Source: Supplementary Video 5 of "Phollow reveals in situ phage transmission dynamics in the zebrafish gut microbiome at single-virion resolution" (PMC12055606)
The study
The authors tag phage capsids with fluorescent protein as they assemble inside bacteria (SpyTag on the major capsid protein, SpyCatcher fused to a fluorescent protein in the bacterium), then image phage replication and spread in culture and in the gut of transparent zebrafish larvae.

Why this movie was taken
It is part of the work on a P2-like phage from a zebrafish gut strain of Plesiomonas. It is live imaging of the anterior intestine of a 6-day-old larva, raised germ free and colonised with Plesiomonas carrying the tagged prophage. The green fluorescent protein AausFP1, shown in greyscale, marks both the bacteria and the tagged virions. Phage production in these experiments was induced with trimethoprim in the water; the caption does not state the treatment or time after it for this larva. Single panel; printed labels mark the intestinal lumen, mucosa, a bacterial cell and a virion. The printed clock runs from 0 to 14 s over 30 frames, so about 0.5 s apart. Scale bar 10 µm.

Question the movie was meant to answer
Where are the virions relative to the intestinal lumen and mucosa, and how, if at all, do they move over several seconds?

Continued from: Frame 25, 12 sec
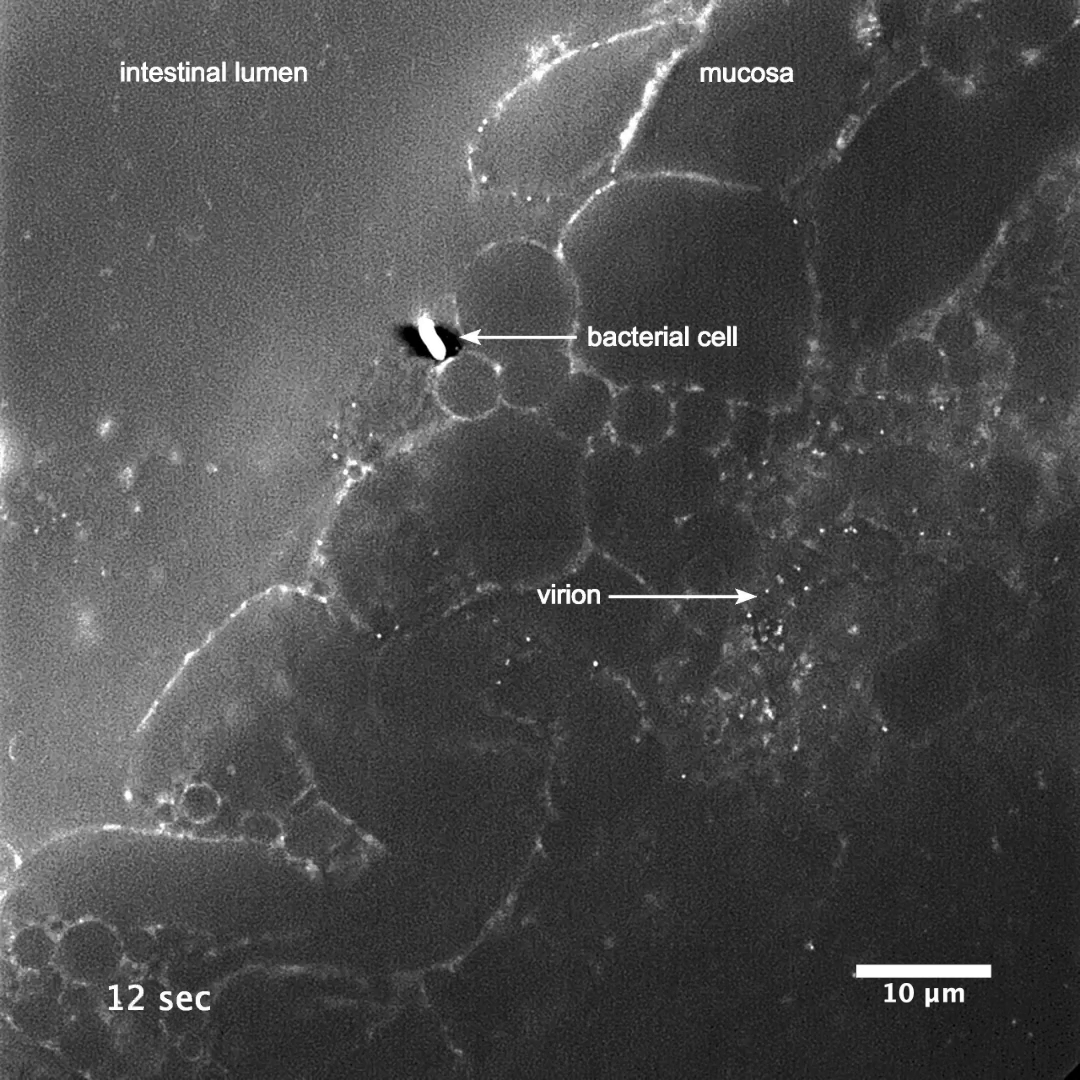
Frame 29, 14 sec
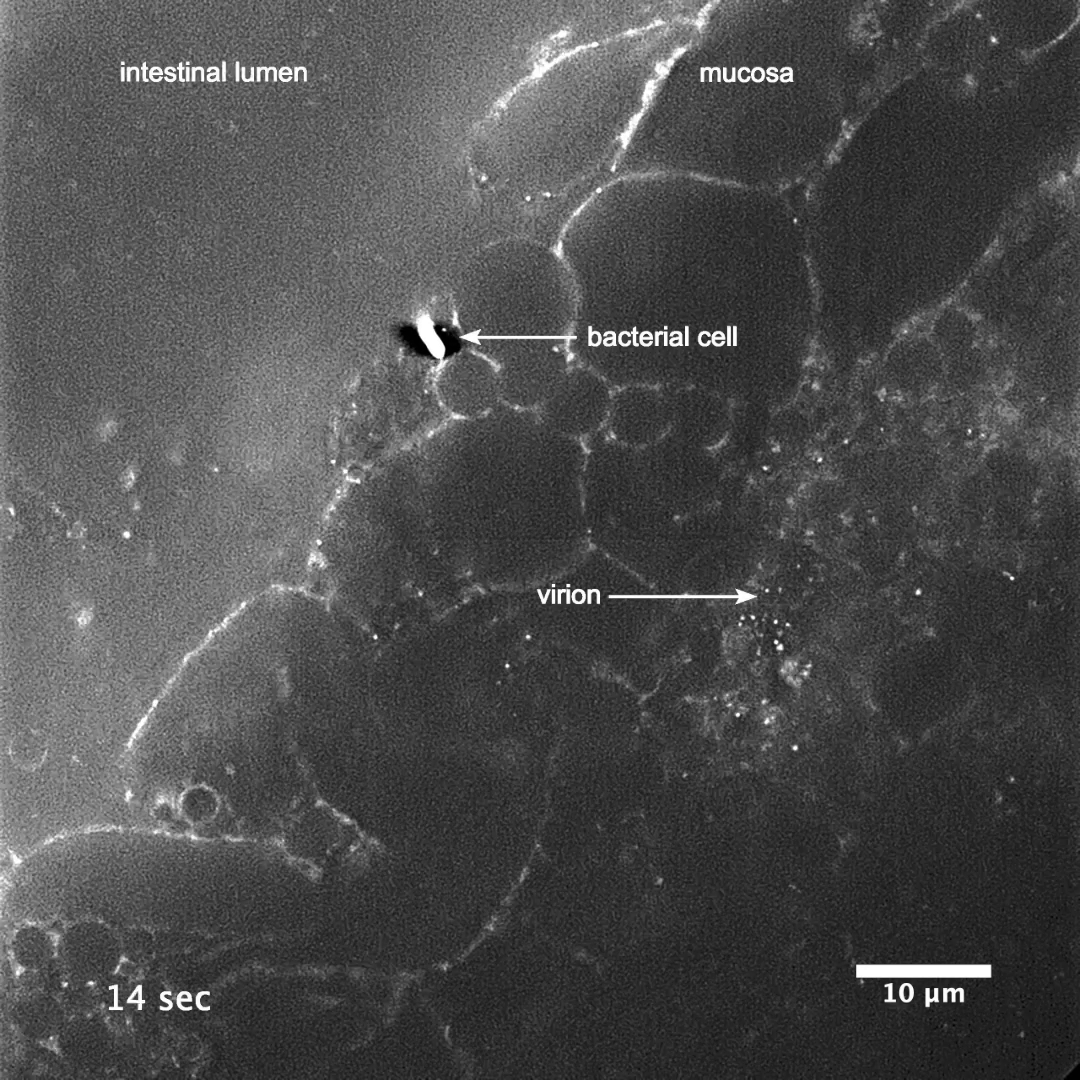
The luminal material holds its position after the bacterium has left. The blurry aggregates neither follow it nor spring back, and the fine puncta once beside its path and behind its pole have wandered only about 0.05 µm since the movie began. This argues against sustained bulk flow here and leaves slow swimming or a narrow current as likelier causes of the bacterium's movement. One aggregate changes from diffuse to streaked to compact without leaving its spot, as if its contents shuffle or it tumbles through focus.

Finer luminal puncta stay mobile: their row rearranges between successive frames, and a bright one appears below the aggregates, by arrival or refocusing. A faint ring just under 3 µm wide, probably a vesicle or shed bleb, has kept its place in the lumen from the start. The brighter part of its rim shifts from one side toward the bottom, as if the shell tilts or tumbles on the spot.

In the mucosa, the cluster below the labelled virion reshuffles but stays in its patch, whereas the labelled virion itself has crept only about 0.6 µm toward the lumen, much as the nearby tissue has, so it is probably anchored. The mucosal bacterium remains intact, so the movie shows virion distribution and motion without capturing a release.

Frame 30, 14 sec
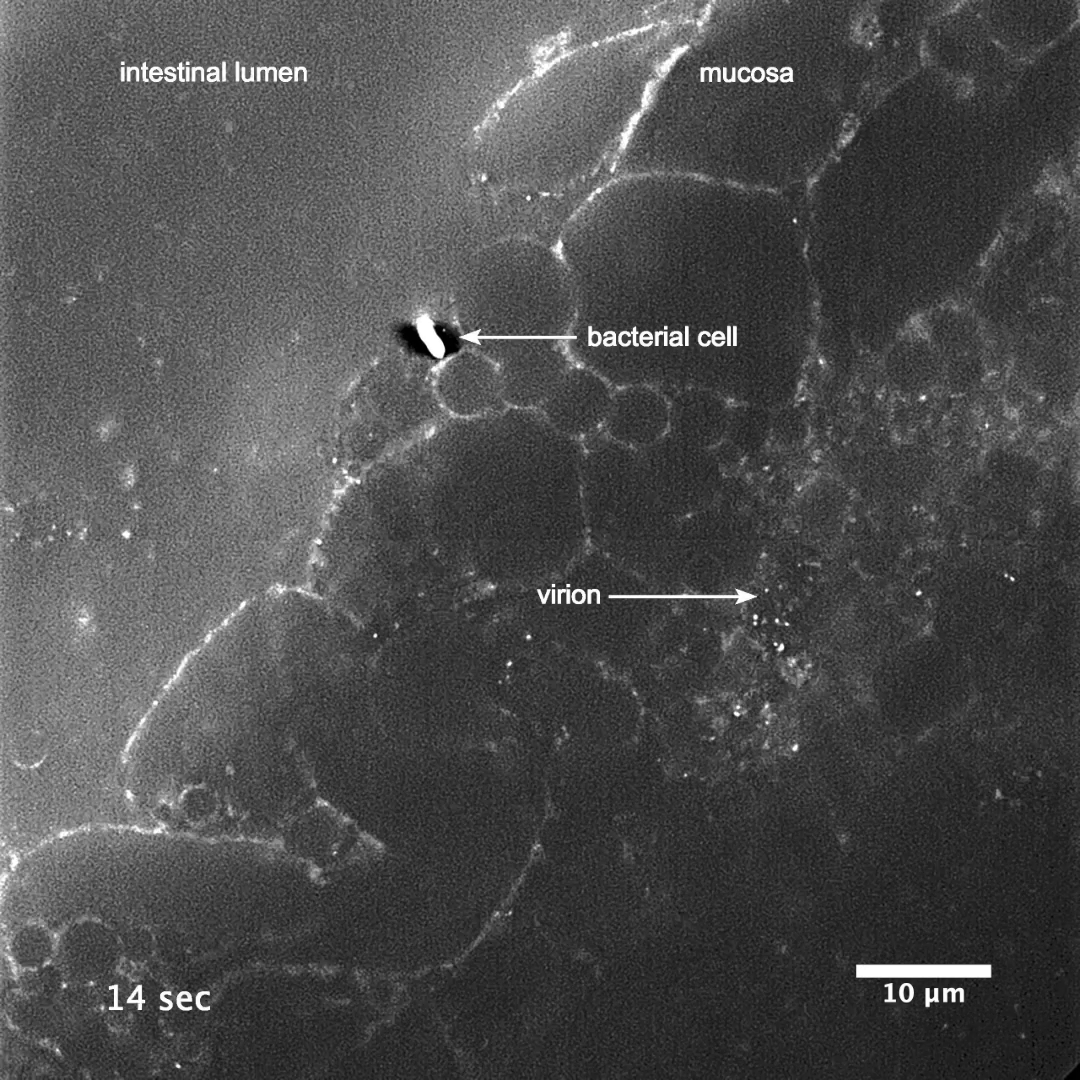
Over this last half-second the lumen still shows its two behaviours. The larger aggregates and the bright punctum beside them hold position, so sustained bulk flow remains unlikely. Next to them, a row of at least five puncta about 5 µm long comes into view. Two at the end nearest the aggregates were already there, and the others replace blurry patches. A free virion could diffuse a few micrometres between frames, but several appearing together probably includes refocusing. With no lysing cell in view, this is not evidence of release.

In the mucosa, the small vesicle-like ring between two profiles fades to a partial arc while neighbouring borders shift slightly, as expected from tissue moving through focus. The luminal ring stays put, and the lit part of its rim shrinks to an arc.

Virions in the patch below the label rearrange, while the labelled virion and a punctum at the lower margin of the patch remain where they were. The movie thus supports virions in both compartments, with anchored and mobile particles in each. It does not show what anchors the still ones or what bounds the mobile ones.

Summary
This gut holds a Plesiomonas lysogen whose prophage can build AausFP1-tagged capsids and release them by lysis. At 0 s, two intact bacteria are present, with puncta consistent with virions or small clusters already sparse in the open lumen, loosely grouped nearer the luminal bacterium and denser among the mucosal profiles. Some cells have therefore probably lysed earlier, but the movie shows no release.

From 0 to 12 s, the luminal bacterium travels away from the mucosa and speeds up from about 0.3 to nearly 2 µm/s. It softens to a glow between 8 and 10 s, probably by tilting or defocusing, and leaves the imaged region without visible lysis around 12 s. Luminal aggregates and a few puncta stay put as it passes, while finer puncta nearby rearrange. By 14 s some form a row, partly through refocusing.

In the mucosa, the labelled virion stays in view throughout and creeps with the tissue, while the cluster below it reshuffles within one patch. The second bacterium stays at the mucosal surface as the tissue moves slightly toward the lumen.

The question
The movie largely answers this: virions lie in both compartments, and each holds still and moving ones. In the mucosa, the labelled virion shifts only about 0.6 µm in 14 s, in small steps toward the lumen like the nearby tissue, and a punctum at the lower margin of the patch moves under 0.2 µm. A free phage should wander micrometres within half a second, so these are probably anchored. Other virions in the patch change position between frames without visibly spreading into the lumen (0 to 14 s). In the lumen, two puncta and the aggregates hold position within about 0.1 µm as the bacterium passes and leaves, so sustained bulk flow is unlikely here. The loose group is mixed, and the dim specks of the open lumen almost never reappear in the same place half a second later, consistent with free diffusion. Mobile virions cannot be linked between half-second frames, the fastest may be missed, focus changes mimic movement, and the image grows noisier with time, so late fading is weak evidence of departure. What anchors or confines the virions is not shown.

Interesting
1. The luminal bacterium accelerates past stationary aggregates. This could be impeded swimming or a narrow current (moderate confidence that broad flow is excluded; low for swimming). Compare a non-motile flagellar mutant and inert beads, with faster volumetric imaging.

2. The mucosal bacterium and the round profile beside it creep steadily toward the lumen by about 1 µm between 0 and 14 s. Neighbouring profiles move only 0.3 to 0.5 µm, and vesicles farther along and luminal aggregates barely move, so this is local tissue deformation and not sample drift. The cell is probably attached or wedged, so any later lysis could release phage directly at the host surface (moderate confidence). Track many cells against a membrane marker during gut contractions, and follow some through lysis.

3. The densest virion patch lies roughly 30 µm from the visible luminal edge, and mixes anchored with mobile particles. It could occupy a mucus-filled cleft between folds, or virions could have crossed or entered epithelium (low confidence in either). Another movie of the same study reconstructs virions inside an enteroendocrine cell, so uptake is possible, but no membrane marker tests it here. Combine three-dimensional imaging with membrane and mucus labels, then perturb mucus or endocytosis. Uncolonised larvae and larvae with AausFP1 but no SpyTag would test for autofluorescence or free label.

